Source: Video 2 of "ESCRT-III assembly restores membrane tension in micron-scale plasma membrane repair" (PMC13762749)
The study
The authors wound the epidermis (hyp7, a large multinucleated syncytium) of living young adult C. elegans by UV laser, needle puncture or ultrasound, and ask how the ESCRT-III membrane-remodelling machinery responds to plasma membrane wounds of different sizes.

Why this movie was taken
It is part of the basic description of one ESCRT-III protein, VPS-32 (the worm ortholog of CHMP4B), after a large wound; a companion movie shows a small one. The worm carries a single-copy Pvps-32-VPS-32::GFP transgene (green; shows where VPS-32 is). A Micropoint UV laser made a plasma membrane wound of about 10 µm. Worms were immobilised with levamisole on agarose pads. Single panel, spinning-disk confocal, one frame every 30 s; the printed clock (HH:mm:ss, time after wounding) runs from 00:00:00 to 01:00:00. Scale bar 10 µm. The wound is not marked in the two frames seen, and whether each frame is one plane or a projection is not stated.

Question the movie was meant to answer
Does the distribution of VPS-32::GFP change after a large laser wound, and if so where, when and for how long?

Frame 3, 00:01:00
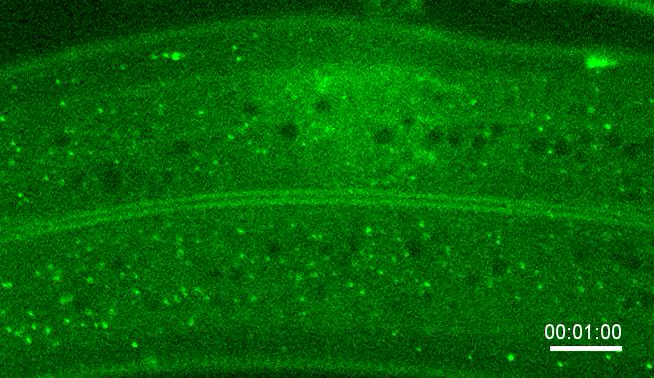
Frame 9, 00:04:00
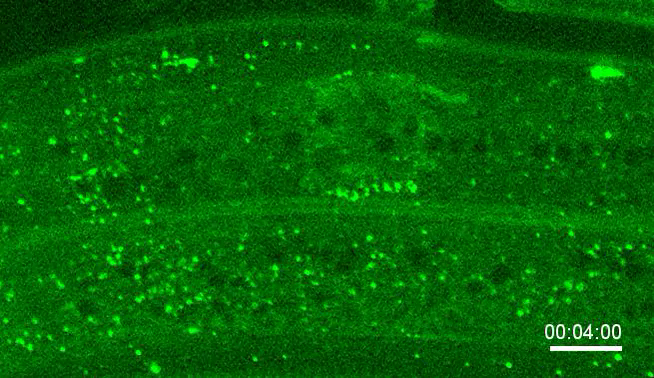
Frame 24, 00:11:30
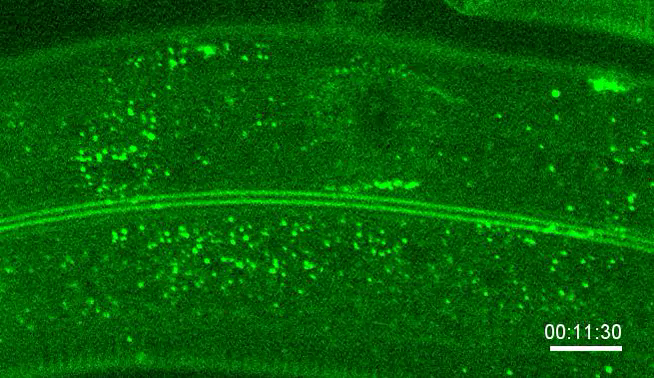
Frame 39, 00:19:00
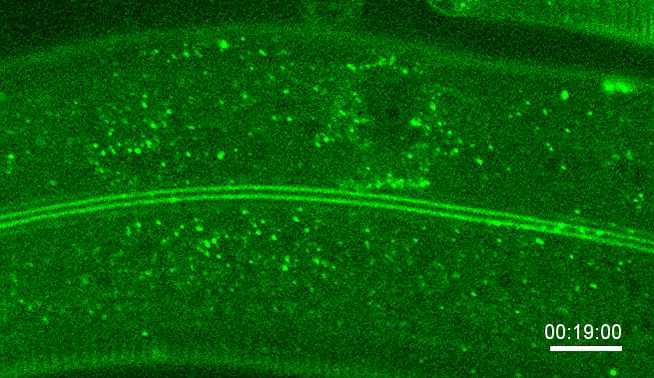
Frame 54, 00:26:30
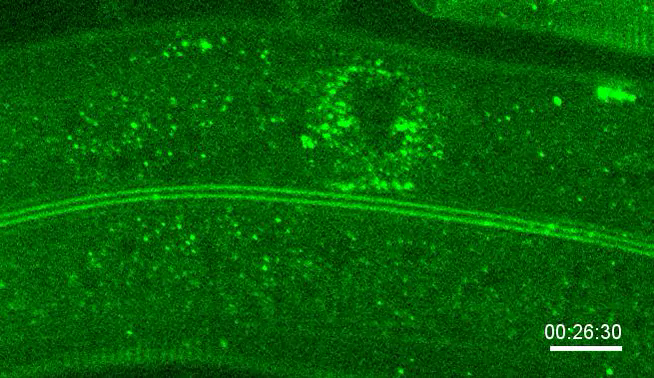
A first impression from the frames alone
VPS-32 assembles in two phases on different sides of the wound. Frames: puncta form first on the seam-facing edge (1.5-8 min), with a weaker stretch on the far edge, while both flanks stay nearly empty. The seam-facing row thins by 11:30, when one half fades. From about 15 min the flanks fill and become the densest regions. The early assemblies run along the body axis, so the first phase has a direction. Known: in cultured cells ESCRT-III usually acts at small wounds within minutes, and calcium can recruit it. Inference: the first phase may be plasma membrane remodelling where the membrane is anchored or folded near the seam and the muscle margin. The second may load onto endosomes or damaged membrane gathered on the flanks. Off-centre laser damage could also explain the sidedness.

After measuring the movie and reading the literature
Repair protein gathers first at seam-facing wound edge
In all three movies of large skin wounds where the worm's side seam is visible, the membrane-repair protein VPS-32 gathers strongly on the seam-facing side within minutes, and the head- and tail-facing sides reach a similar stage about 10 or more minutes later or hardly fill.

The side of the worm is covered by one giant cell, hyp7, which meets the seam along a lengthwise border. The cause of what follows is untested: there are no z-stacks, no wounds placed at set distances from the seam, and one animal per movie.

In Video 2 a row of puncta facing the seam fills a third of its box by 5 min. The head- and tail-facing flanks stay at baseline until about 13 min and pass 10% at 18-19 min. Three thresholds give the same gap. One half of the row fades, as the first reader said. The far edge carries only a weak early line and becomes strong after 22 min at two of three thresholds, later than the flanks. Focus drifts, but the flanks are empty in both early planes, so focus does not explain the gap.

The seam-facing side leads in 3 of 3 large-wound movies where the seam is visible. In the Video 6 laser wound it passes 10% at 3 min against 13.5 min for one flank, while the other barely fills. In the Video 3 needle wound the seam rows are half-maximal at 7 min and the flanks at 19 and 25. Video 7 is one-sided early but shows no seam. Small wounds show one focal cluster.

Video 6 offers a clue to why. A VPS-32 band appears on a lengthwise membrane line present before the wound (y=200 on y=199). But that line already carried faint VPS-32, its signal dips at 8 min, a second band is 4-6 px off its membrane edge, and both flanks pass 5% at 2 min. In Video 3 the left flank passes 5% before the far row does. So the seam side leads, while other lengthwise edges do so inconsistently.

Off-centre laser damage is unlikely, since the Video 2 haze is strongest on the opposite edge and a needle also gives seam-side-first order. Two rivals stay open: an optical-slice effect at steep membrane walls, and chance, given three animals.

The proposed chemistry is not supported. The paper finds no substantial overlap of VPS-32 with endosome markers, against an endosomal second phase; anchoring was not tested.

The paper describes progressive circumferential assembly and plots total intensity; the text read says nothing of side order. Its figures could not be viewed, so its image panels may show the rows. Searches found no report.

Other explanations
1. Optical-slice geometry: steep membrane walls at the seam put more membrane in one plane, so even recruitment looks like a row. For: whether frames are one plane is unstated, and lines match membrane edges. Against: rows are mostly absent before wounding, limited to the wound's length, and flank emptiness survives focus change. About 20%; needs z-stacks, not available.
2. Off-centre or box-shaped laser damage. For: the Video 2 haze has straight sides. Against: haze strongest on the opposite side, and a needle wound also fills the seam side first. About 10%.
3. One gradual accumulation with a randomly placed start. For: Video 6 flanks rise early and gradually; Video 7 fills from the top round (20% top against 1.8% bottom at 5 min, 24% against 16% at 17 min); only three seam-visible animals, so 3 of 3 could be chance (1 in 8 for a seam-or-far coin toss). Against: 15-16 min gap with flat flanks in Video 2. About 20%.
4. Focus drift or display: excluded as main cause for Video 2.
5. Two biochemical phases: untested here; endosome half disfavoured.

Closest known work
Nearest, opened: PMC13762749 (source). Same recordings; reports progressive circumferential assembly and peri-wound puncta. Left as new: the seam-facing side leads (3 of 3), and one early band lies on a pre-wound membrane line (1 of 1 with a wide-field membrane marker).
PMC7043892 (opened in extracts): laser wounds in lateral worm epidermis; fast membrane and PIP2 reorganisation, actin ring by 5 min; describes lateral against muscle-covered regions of hyp7. No ESCRT or sidedness in the passages read.
PMC13374510 (opened in extracts): human cells; CHMP2B wave travelling to an ablation at a lamellipodium edge and narrowing to a focus. Directional arrival, but no tissue borders.
PMC10010689 (abstract only): folded membrane domains of the lateral epidermis; not wounds. PMC10161044 (abstract only): endosome exocytosis in endothelial repair.

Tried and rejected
Narrowed on recheck: 'all lengthwise edges first' (far edge strong only after 22 min in Video 2 at two of three thresholds; lower edge and muscle line not ahead of flanks in Video 6 by the 5% measure). Rejected: focus drift as cause; off-centre laser dose as cause; flanks denser than the row in % area at 25 min; a universal clean two-phase split (Video 6 right flank barely fills). Technical: first registration failed and was replaced; a check gave no output and was rerun. Video 6 drift tracking lost correlation after about 25 min, so its sector values beyond about 40 min are unsafe, including the 34 and 44 min crossings as exact times.

